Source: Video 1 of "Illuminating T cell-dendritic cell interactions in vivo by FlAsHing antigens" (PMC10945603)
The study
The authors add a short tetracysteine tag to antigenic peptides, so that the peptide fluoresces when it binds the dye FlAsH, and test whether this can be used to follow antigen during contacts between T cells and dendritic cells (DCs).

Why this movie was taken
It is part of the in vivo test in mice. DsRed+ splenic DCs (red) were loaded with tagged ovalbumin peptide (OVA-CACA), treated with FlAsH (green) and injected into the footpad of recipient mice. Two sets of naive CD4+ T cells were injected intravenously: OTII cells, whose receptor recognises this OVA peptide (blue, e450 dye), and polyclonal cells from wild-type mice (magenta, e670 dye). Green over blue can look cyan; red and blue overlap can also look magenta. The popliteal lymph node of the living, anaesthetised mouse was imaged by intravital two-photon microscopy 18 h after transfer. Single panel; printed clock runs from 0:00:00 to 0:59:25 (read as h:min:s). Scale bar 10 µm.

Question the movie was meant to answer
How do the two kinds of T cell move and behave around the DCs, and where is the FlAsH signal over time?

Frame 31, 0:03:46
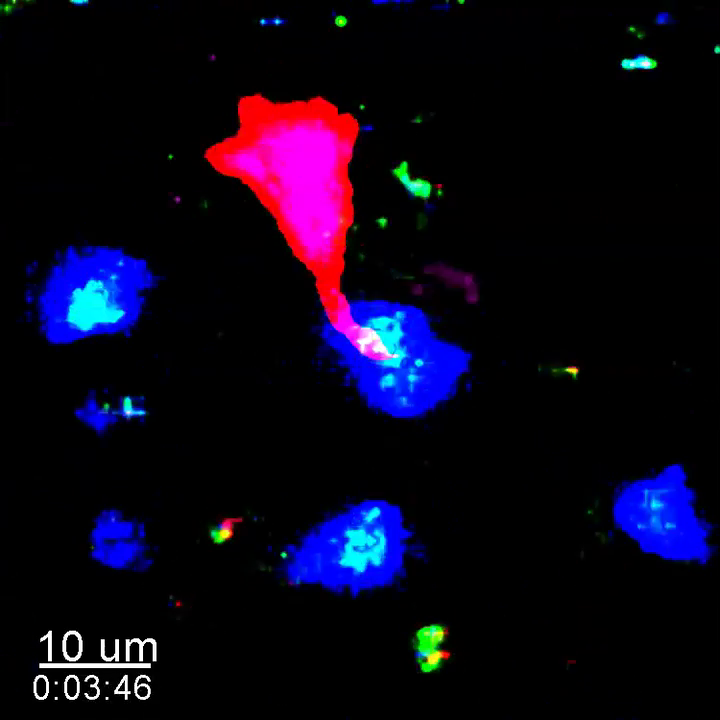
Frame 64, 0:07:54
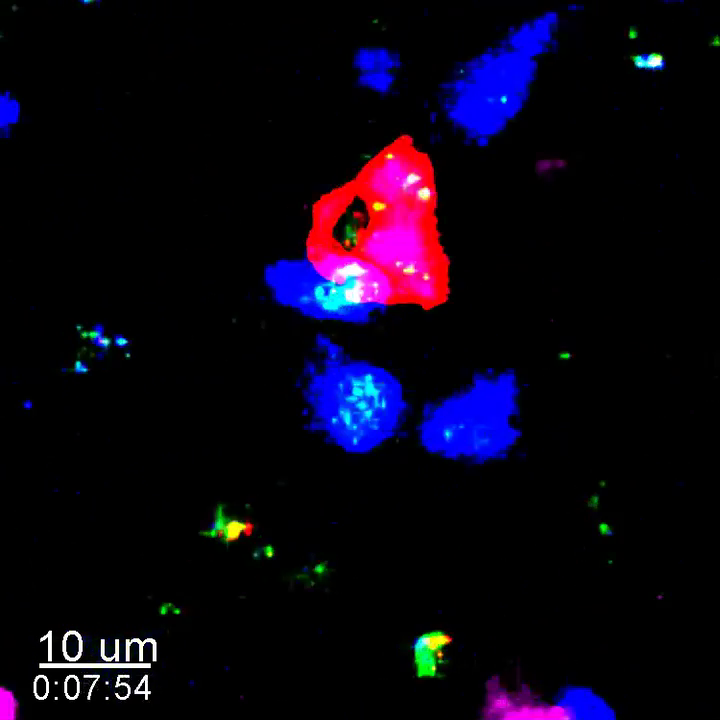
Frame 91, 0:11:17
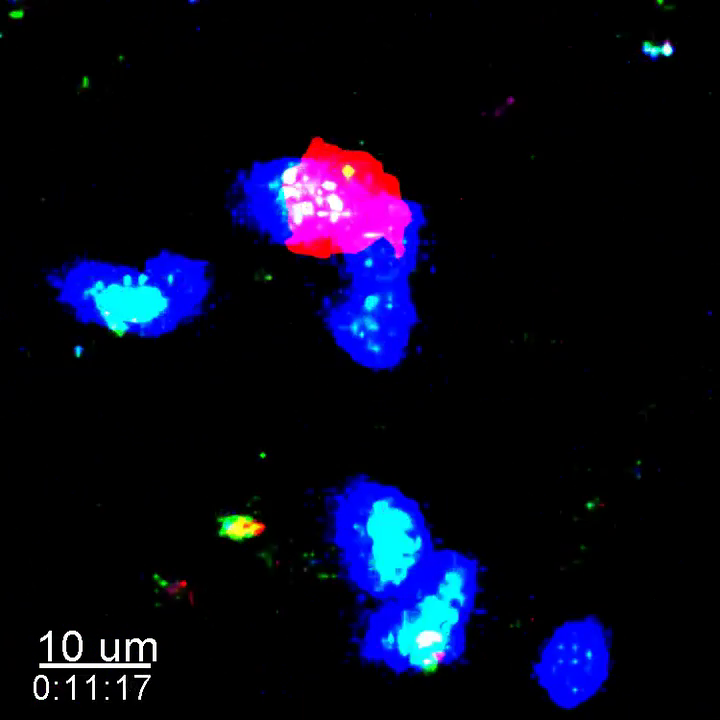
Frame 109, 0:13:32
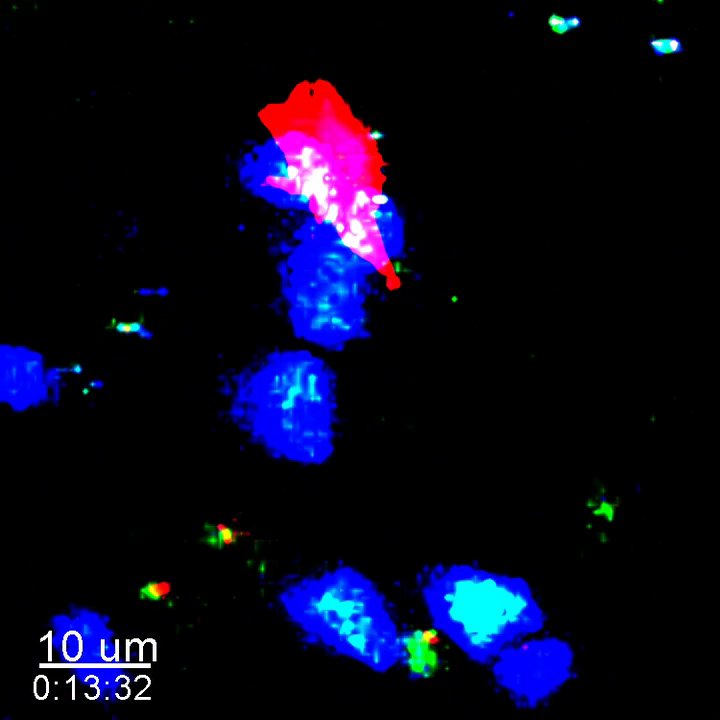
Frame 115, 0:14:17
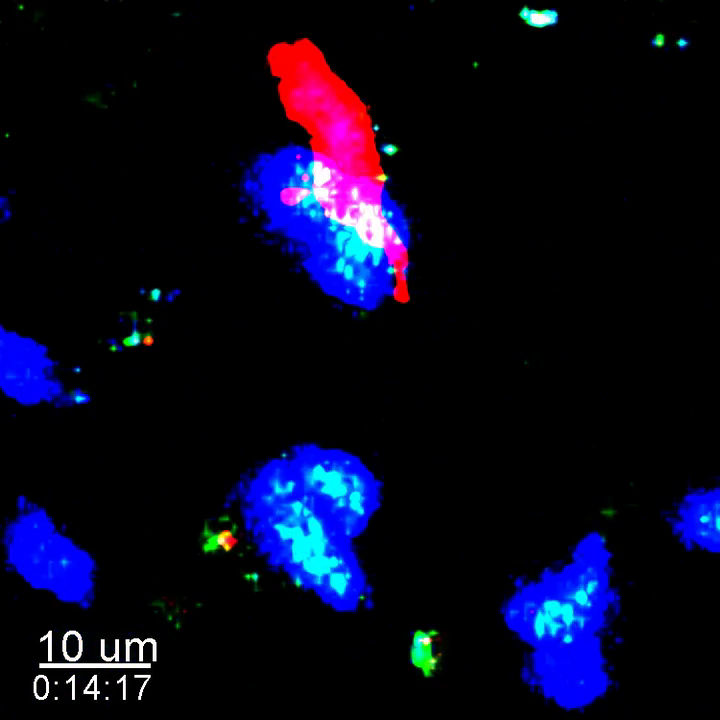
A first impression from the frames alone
Freely crawling OTII cells carry FlAsH with no DsRed attached, while polyclonal cells in the same space do not. Seen: many OTII cells with no DC contact hold large FlAsH patches and keep crawling, for example at 0:03:46, 0:11:17, 0:27:05, 0:38:21, 0:46:38 and 0:52:16. By the earlier scan-by-scan count, 44% of 372 free OTII outlines were FlAsH+, against 1 of 56 polyclonal outlines. Most of these patches show no visible DsRed. Established: T cells can take peptide-MHC and membrane from antigen-presenting cells through receptor-dependent trogocytosis. Inference: antigen-specific cells have removed peptide from DCs before or during the movie, so FlAsH would record past specific contacts. Cytosolic DsRed need not follow membrane-borne peptide. Outlines repeat the same cells, so the count is not a count of independent cells.

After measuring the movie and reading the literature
Roaming T cells' green may not be antigen
Blue-dyed antigen-specific T cells crawling away from the dendritic cell show green that the magenta control cells lack, as the paper reports, but the green appears in 66 of 68 large-cell tracks, at the thickest part of the cell, so blue dye leaking into the green channel is at least as likely as captured antigen.

The decisive test is missing: no available movie has e450-labelled OTII cells with untagged peptide, or swapped dyes. What follows describes one field and leaves the cause open.

A T cell that takes antigen from a dendritic cell and walks away would carry a record of the meeting. The movie seems to show this, and the paper says so. The contrast is real. Depending on threshold, 46-68% of 397 free OTII outlines are green against 3-11% of 178 polyclonal outlines, most of those being overlaps, debris or specks. Size-matching leaves 59% of 201 against 10% of 61. The outlines repeat the same cells.

The pattern is less like captured membrane than expected. Green occurs in 66 of 68 large OTII tracks, is deeper than random patches in 96 of 101 tracks, and has only a slight rearward offset. It follows displayed size across 152 tracks (0.81) and, as total green, within 16 of 17 tracks. It does not fall away from the visible dendritic cell.

One 890 nm beam excites both FlAsH and e450, the OTII dye, while the control dye e670 has a separate beam. A search of the paper found no unmixing or dye swap. Leakage of e450, sharpened by display clipping, is my best inference at about 55%. It is not shown. Of three blue-brightness proxies at matched size, one agrees, one is null and one is opposite; mean green per pixel follows size within tracks only marginally; and 45% of size-corrected variance lies between tracks, which could be dye load or antigen.

Two other results urge caution about antigen. In Video 2, free OTII cells are no greener than SMARTA controls, 4 of 135 against 5 of 240, though acquisition and display differ. In Fig 6e, OTII cells cultured three days with untagged OVA read almost as high in the FlAsH channel as with tagged peptide, so activation or untagged dye could contribute.

Uptake itself has separate support: flow at 36-42 h with no-antigen and bystander-receptor controls, correlation with biotin peptide and MHCII, and no DsRed transfer. At 18 h the flow shift is small. Uptake may therefore contribute to the green seen here; I give it about 25% as the main source.

The observation and its reading are already in the source paper. What remains new is a caution: in this movie, green inside an e450 cell should not by itself be read as captured antigen. A blue-green plot of the raw Dryad data, untagged-peptide DCs and swapped dyes would settle it.

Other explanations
1. Captured peptide-MHC (authors, first reader): about 25% as main source; a minority contribution is more likely than that. For: flow uptake at 36-42 h with no-antigen and bystander-TCR controls (Fig 5), correlation with biotin peptide and MHCII at 48 h, no DsRed/ReAsH transfer, between-track differences. Against: core-filling, size-dependent green in 66 of 68 large tracks; weak 18 h flow shift; no excess in free OTII in Video 2.

2. Green of activated OTII that is not tagged peptide (autofluorescence, blasting, untagged dye binding): about 15%. For: in Fig 6e, OTII cultured 3 days with DCs given untagged OVA have FlAsH MFI near 1270, against about 1440 with OVA-CACA and about 410 with no peptide (read off the bars). Against: 3 days in vitro, not 18 h in vivo; Fig 5 has no untagged-OVA arm, so cannot settle it.

3. Projection overlap with green debris: about 5% as the main source. It explains several polyclonal positives, not the centred OTII green.

4. Repeat-frame or codec artefact: rejected for presence; each scan counted once.

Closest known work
Nearest: PMC10945603, the source (opened): same movie, observation and uptake reading. Left over is only the size, core-location and dye-confound check.
PMC5501581 (opened, passages): CD8 T cells acquire DC membrane and MHCII in vivo in surface patches; differs in cell type, organ and antibody staining.
PMC8151334 (opened, passages): review of T cell trogocytosis, including MHCII.
PMC6886781 (opened, passages): bleed-through causing false positives in multicolour and multiphoton imaging, with DAPI/AF488 as the blue-green case; not e450 or FlAsH.
PMC3575485 (abstract only): MHCII transfer to CD8 cells.

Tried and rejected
Green outlines as proof of uptake: rejected, since size predicts positivity. Rear cap: only a slight offset (-0.028 radii). Fall-off away from the visible DC: none. Position-test control: red DC overlap on touching OTII ranks 0.35 in depth (n = 61), so the test can return rim-biased objects; green there ranks 0.86 (n = 53). Three blue-brightness proxies for leakage: one for, one null, one opposite, so leakage is not proven. Pixelwise blue-green regression: not possible with clipped blue. Search for papers on e450 leakage: none found. Uptake was not followed contact by contact.

